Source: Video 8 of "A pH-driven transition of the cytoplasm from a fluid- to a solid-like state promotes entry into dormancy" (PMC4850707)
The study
The authors deplete energy or change the cytosolic pH in budding yeast and other cells, and test what this does to the physical properties and organisation of the cytoplasm.

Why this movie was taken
It follows a cytoplasmic protein and a tracer particle through the same pH manipulation. Budding yeast (S. cerevisiae) grow in a microfluidic flow chamber, imaged by fluorescence. Left panel: cells expressing Gcn3-GFP (Gcn3 is a subunit of the translation factor eIF2B). Right panel: cells expressing GFP-µNS, a viral protein that forms discrete particles in the cytoplasm, used as foreign tracers. Both panels are shown in grey; they appear to be separate cells, as both markers are GFP. A label at the bottom names the solution: SD-medium (standard pH about 5.5) or, for part of the movie, phosphate buffer of pH 5.5 with 2 mM DNP and 2% glucose. DNP carries protons across the membrane, so internal pH approaches external pH. The printed clock runs from 0 to 240 min over 25 frames (about 10 min apart if even). Scale not given.

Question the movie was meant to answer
Do the distribution of Gcn3-GFP and the movement of GFP-µNS particles change when the solution is switched, and if so, when does each change relative to the other?

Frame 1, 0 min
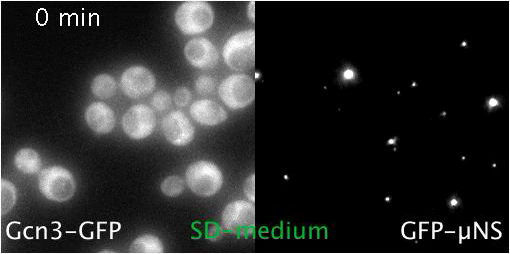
These yeast are in their growth state, with Gcn3 dissolved through the cytoplasm. Gcn3-GFP fills the cells almost evenly, with no discrete foci or filaments, and is dimmer only in large round compartments that are most likely vacuoles, which exclude the protein. Gcn3 is the alpha subunit of eIF2B, the exchange factor that reloads eIF2 with GTP for translation initiation, so a soluble pool fits cells that are making protein, although translation is not measured here. Several small cells sit against larger ones, probably buds or young daughters.

In the other cells, whose outlines are invisible, GFP-µNS has assembled into separate particles of very different brightness, probably reflecting different sizes. As µNS is a viral protein with no expected yeast partners, its motion should report how freely the cytoplasm lets large objects move. One frame cannot show that motion.

In SD medium of about pH 5.5, yeast are known to hold their cytosol near neutral, largely because the plasma membrane ATPase Pma1 spends ATP to export protons. DNP will let protons back in, and the glucose should keep glycolysis supplied, so acidification can be tested with less energy depletion. The test is whether Gcn3 assembles and the particles slow down, in which order, and whether both reverse.

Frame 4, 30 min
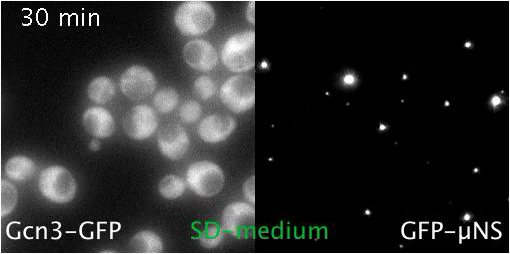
The yeast are still growing, and both reporters give the baseline for normal cytosolic pH. One cell at the edge of the cluster starts a bud that is just visible by 10 min and clearly larger by 30 min, and the small cells at the cluster's centre enlarge. Gcn3 also fills the new bud, and it stays diffuse everywhere without foci or filaments, so growth and repeated imaging alone do not make it assemble. The vacuoles, seen as Gcn3-poor compartments, change position and outline within their cells, which suggests a cytoplasm that still flows and remodels.

In the other cells, most GFP-µNS particles change place from one time point to the next, some by about half a cell diameter over the interval. This fits a fluid cytoplasm, where metabolic activity is known to help large particles move. However, growing cells also push each other, and samples 10 min apart cannot separate that drift from diffusion or give a diffusion rate.

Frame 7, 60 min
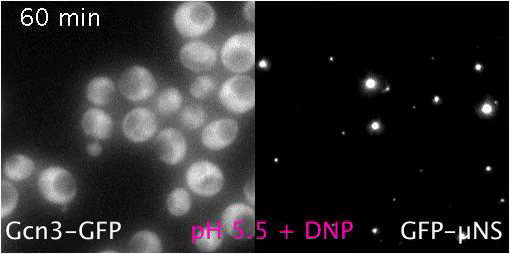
The DNP label has appeared, but neither reporter yet shows that the cytosol has acidified. The label changes between 50 and 60 min, so the new buffer has had at most about 10 min and perhaps only just arrived. DNP should let protons in faster than Pma1 can remove them, and a falling pH would be expected to quench GFP. Gcn3-GFP and the GFP-µNS particles are both as bright as in SD medium, so this frame still belongs, functionally, to the baseline. Gcn3 remains diffuse in mothers and buds, without foci or filaments, so eIF2B has not visibly assembled.

GFP-µNS particles keep changing place through 40 and 50 min and into the first DNP-labelled frame. The particle beside the brightest one looks smeared at 60 min, as some did in SD medium, perhaps from movement during exposure or defocus. Nothing yet indicates arrest. However, one small Gcn3 cell shifts bodily beside its larger neighbour at the switch, probably pushed by flow, so displacement across this step cannot be read purely as motion within the cytoplasm.

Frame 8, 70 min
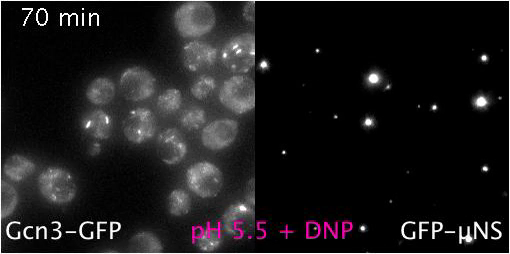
EIF2B has begun to assemble, within at most 20 min of the switch to DNP. Gcn3 leaves its even distribution and collects into bright dots and short rods, with several in one large cell and two in a cell at the cluster's edge. Most other cells turn granular, while a few, such as the oval cell, stay nearly smooth, so cells probably acidify at different rates or differ in eIF2B level. Rods suggest ordered stacking: in starved yeast, an acid cytosol triggers eIF2B to form bundled filaments that are probably inactive [PMC7358136]. The diffuse signal dims to about 60% even in the smooth oval cell, where no assemblies take it up, so acid quenching of GFP probably contributes. In these cells the pH has therefore probably fallen.

The GFP-µNS particles have not arrested: many shift by a fraction of a cell diameter in different directions, which uniform flow would not produce. They have not dimmed either. The simplest reading is that the µNS cells have not yet acidified, perhaps because the two series are offset in time. Gcn3 assembly is thus seen first on the clock, but the tracers have not yet been tested under the same conditions.

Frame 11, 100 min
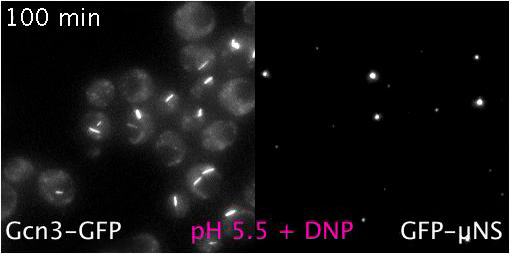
EIF2B is consolidating from many small assemblies into one or two long rods per cell. The cell with several dots and short rods at 70 min holds a single thick rod by 80 min, and small central cells, only granular before, have rods by 80 to 100 min. The granules fade as rods brighten, so filaments probably bundle, or larger ones grow from the remaining pool; in energy-depleted yeast, large eIF2B filaments are bundles of smaller ones [PMC7358136]. The oval cell and several large ones still lack clear rods, so the response remains uneven.

The tracers are now losing mobility. From 70 to 80 min GFP-µNS particles dim to about a third, probably as acid finally quenches GFP in these cells, about 10 min after Gcn3 dimmed. Their typical displacement per 10 min falls over the same interval, to less than a third of its starting value by 90 min and about a seventh by 100. This fits an acidified cytoplasm that hinders large particles.

Counted from each marker's own dimming, particles slow and Gcn3 assembles on a similar scale of 10 to 20 min, so the earlier appearance of rods does not establish an order. Many rods still change orientation between 90 and 100 min, so Gcn3 cells are not fully immobile inside, unless the cells themselves turn.

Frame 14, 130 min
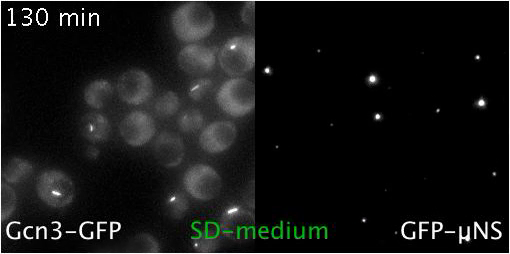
The Gcn3 cells are recovering from acidification, and eIF2B filaments are dissolving quickly. Assembly was still going on in DNP: a previously granular cell gains a small rod at 110 min. About sixteen rods persist at 120, the first SD-labelled frame, but by 130 only about six or seven remain, and the thickest rod in the cluster is gone. Dissolution thus becomes widespread within at most 20 min of DNP removal. With the proton leak removed, Pma1 is probably restoring near-neutral pH, although SD also returns nutrients. Even Gcn3 signal now fills the cells more brightly, as expected from subunit release; brightening in large cells that lacked clear rods suggests relief of acid quenching too. Six or seven cells retain an assembly, so recovery is uneven.

GFP-µNS particles remain nearly in place through 130 min, but they also remain dim. The µNS cells have therefore probably not recovered their pH yet, and their stillness does not show that filaments dissolve before an equally neutralised cytoplasm loosens. Rods had kept reorienting in DNP while cell outlines barely changed, which suggests rotation within the cytoplasm, so that cytoplasm was probably not completely rigid.

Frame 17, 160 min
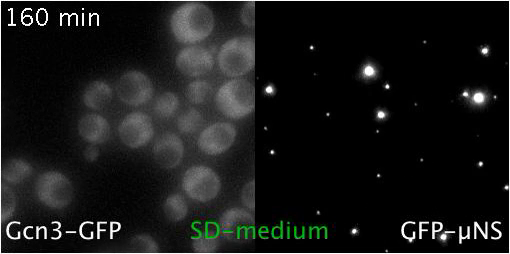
EIF2B disassembly finishes, and the cytoplasm lets large particles move again. By 140 min only about three clear Gcn3 assemblies remain, mostly shrunken to dots, and by 150 none is visible: Gcn3 again fills every cell except its vacuoles. The last rods thus disappear within about 40 min of DNP removal, as expected for reversible filaments rather than irreversible aggregates. Bud growth has not clearly resumed.

GFP-µNS particles brighten about fourfold between 130 and 140 min and shift noticeably in that same interval. One then closes in on a bright neighbour through 150 and 160 min, and others smear at 150, as in the starting medium. Differing directions of movement argue against uniform flow, although whole cells may contribute.

The brightening probably reflects relief of acid quenching, and also lets faint particles be seen. It comes one time point after Gcn3 brightened, so the µNS cells probably recovered their pH later. Particle movement returns together with that brightening, just as most Gcn3 rods went when Gcn3 brightened, which fits a common dependence on pH but leaves the order of the two recoveries unresolved.

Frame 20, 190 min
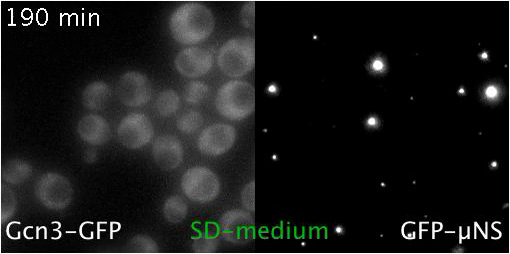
The yeast hold their recovered state: eIF2B stays dispersed and the cytoplasm still lets large particles move, but growth has not visibly restarted. Gcn3 remains diffuse through every frame to 190 min, with no rods or dots returning, so the disassembly is stable in SD medium. Vacuoles, still Gcn3-poor, shift and round within several cells while cell outlines barely change, which suggests that the contents are mobile. Buds, including the small one at the cluster's edge, do not clearly enlarge. Loosening of the cytoplasm is therefore not enough to bring back growth promptly; cells probably still need to restore metabolism or cell-cycle progress.

The GFP-µNS particle that had approached the brightest one separates by 170 min and stays apart, so the two had not fused. Other particles move in different directions, and some faint ones come and go, probably crossing the focal plane. Many steps remain only a fraction of a cell diameter, so full recovery of baseline mobility is not established.

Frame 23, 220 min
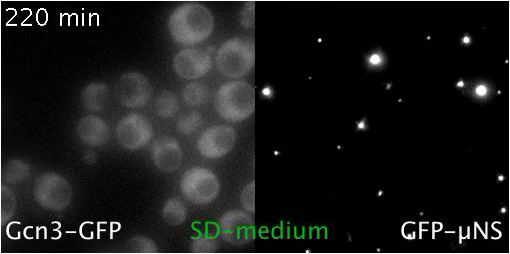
The yeast remain in the recovered but non-growing state, about 100 min after DNP removal. eIF2B stays dispersed: Gcn3 fills the cytoplasm without rods or dots, while vacuoles keep changing outline, one becoming clearer in a cell at the cluster's centre. Buds do not clearly enlarge, although before DNP one emerged and grew visibly within 30 min. The long lag probably reflects slow metabolic or cell-cycle recovery, but lasting DNP stress or light damage could also contribute.

GFP-µNS particles keep moving, supporting a cytoplasm that still lets large particles move. A small particle appears beside one of the brightest at 200 min, is nearly lost at 210, and a smeared one lies nearby at 220, probably from movement through the focal plane. Several particles share a sideways shift between 200 and 210 min, suggesting some drift, but others move differently. Particles also differ in step size, as expected if size or local crowding matters.

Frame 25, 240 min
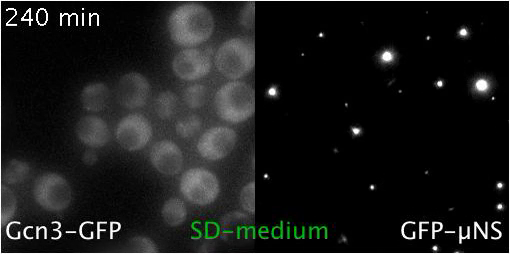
The yeast end the movie with eIF2B dispersed and a cytoplasm that lets even large particles move, though still without visible growth. Gcn3 remains diffuse outside the vacuoles, with no rods returning, and buds have not clearly enlarged about two hours after DNP removal. Soluble eIF2B therefore does not by itself show that translation or growth has resumed.

The GFP-µNS particle beside one of the brightest moves away from it through 230 and 240 min, by roughly half a cell diameter in total, while another very bright particle moves the opposite way. A third smears at 230 and is compact again at 240, probably through movement or focus. Such steps approach those before DNP, strengthening the case for recovered mobility, although unseen cell movement could contribute.

Overall, Gcn3 leads the particles by about 10 min on the printed clock in both directions. However, Gcn3-GFP also dims and brightens about 10 min before GFP-µNS does, so the lead probably reflects later pH change, or a time offset, in the separate µNS cells. Both changes reverse, but their order, and whether one causes the other, remains open.

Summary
In SD medium (0–50 min), the yeast grow. Gcn3, and presumably eIF2B, stays dissolved outside the vacuoles, and GFP-µNS particles keep changing place. The DNP label appears at 60 min, when neither reporter has changed. By 70 min, Gcn3 dims and assembles into dots and short rods, which consolidate into one or two long rods in many cells by 100 min. An acid cytosol is known to trigger eIF2B filaments, which are probably inactive [PMC7358136]. The particles dim to about a third by 80 min, probably through acid quenching, and lose mobility by 90–100 min, as expected if acidified cytoplasm hinders large objects.

The SD label returns at 120 min. By 130 min Gcn3 brightens and about ten of sixteen rods are gone; all have dissolved by 150 min. Particles brighten and move noticeably from 140 min and keep rearranging until 240 min. Both responses therefore reverse, yet bud growth does not visibly resume.

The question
Both reporters change with the solution, but their order is not resolved. On the printed clock, Gcn3 assembles by 70 min, while particle displacement falls from 70–80 min and becomes small by 90–100 min, about a seventh of baseline. On return to SD medium, most rods go by 130 min, particles move by 140 and the last rods vanish by 150.

However, GFP brightness suggests that pH changed about 10 min later in the µNS cells: Gcn3-GFP dims by 70 and brightens by 130 min, GFP-µNS by 80 and 140. In the paper's separate µNS movie, the particles dim within 2 min of a switch to pH 5.5 with DNP, then take about 10 min to settle. So a late buffer change or a time offset between the panels is likely here. Counted from its own dimming, each marker responds within about 10–20 min. On recovery, particles move in the same interval in which they brighten, while the last rods need 10–20 min after Gcn3 brightens. The apparent lead of Gcn3 is therefore not evidence that eIF2B assembly precedes or causes the arrest.

In that other movie, particles also regain movement in pH 7.5 buffer with DNP, which points to acidity rather than DNP itself. Samples 10 min apart cannot give diffusion rates, and µNS cell outlines are unseen.

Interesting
1. Growth stays stalled after eIF2B disperses. The small bud at the cluster's edge is no clearly larger at 240 than at 60 min. In the paper's brightfield movie, which passes through pH 7.5 with DNP before SD returns, buds enlarge within about 50 min of SD medium and new ones appear by about 70 min. The stall here is therefore longer. The direct return from acid to SD, strain differences or light damage may explain it. I am confident of the stall, not its cause. Puromycin labelling, a pH sensor and an imaged control without DNP would help.

2. Gcn3 assembly differs between neighbours: several large cells never form clear rods, while some small ones do. Cells may differ in pH, eIF2B level or age. The difference is clear, its cause is a guess. Imaging a pH sensor with tagged Gcn3 in the same cells would test it.

3. Diffuse Gcn3 in most cells stays at roughly 40–60% of its 60-min level until the end, although µNS particles regain brightness. It declines through DNP even in cells without rods and jumps back only partly at 130 min. As it does not decline under the same imaging in SD medium, before or after DNP, bleaching alone explains this poorly unless replacement by synthesis stopped in DNP. Gcn3 may have been lost then, or incompletely recovered pH may quench it; display scaling could contribute. Confidence is low. Raw intensities, Gcn3 immunoblots and a DNP-free control would separate these.

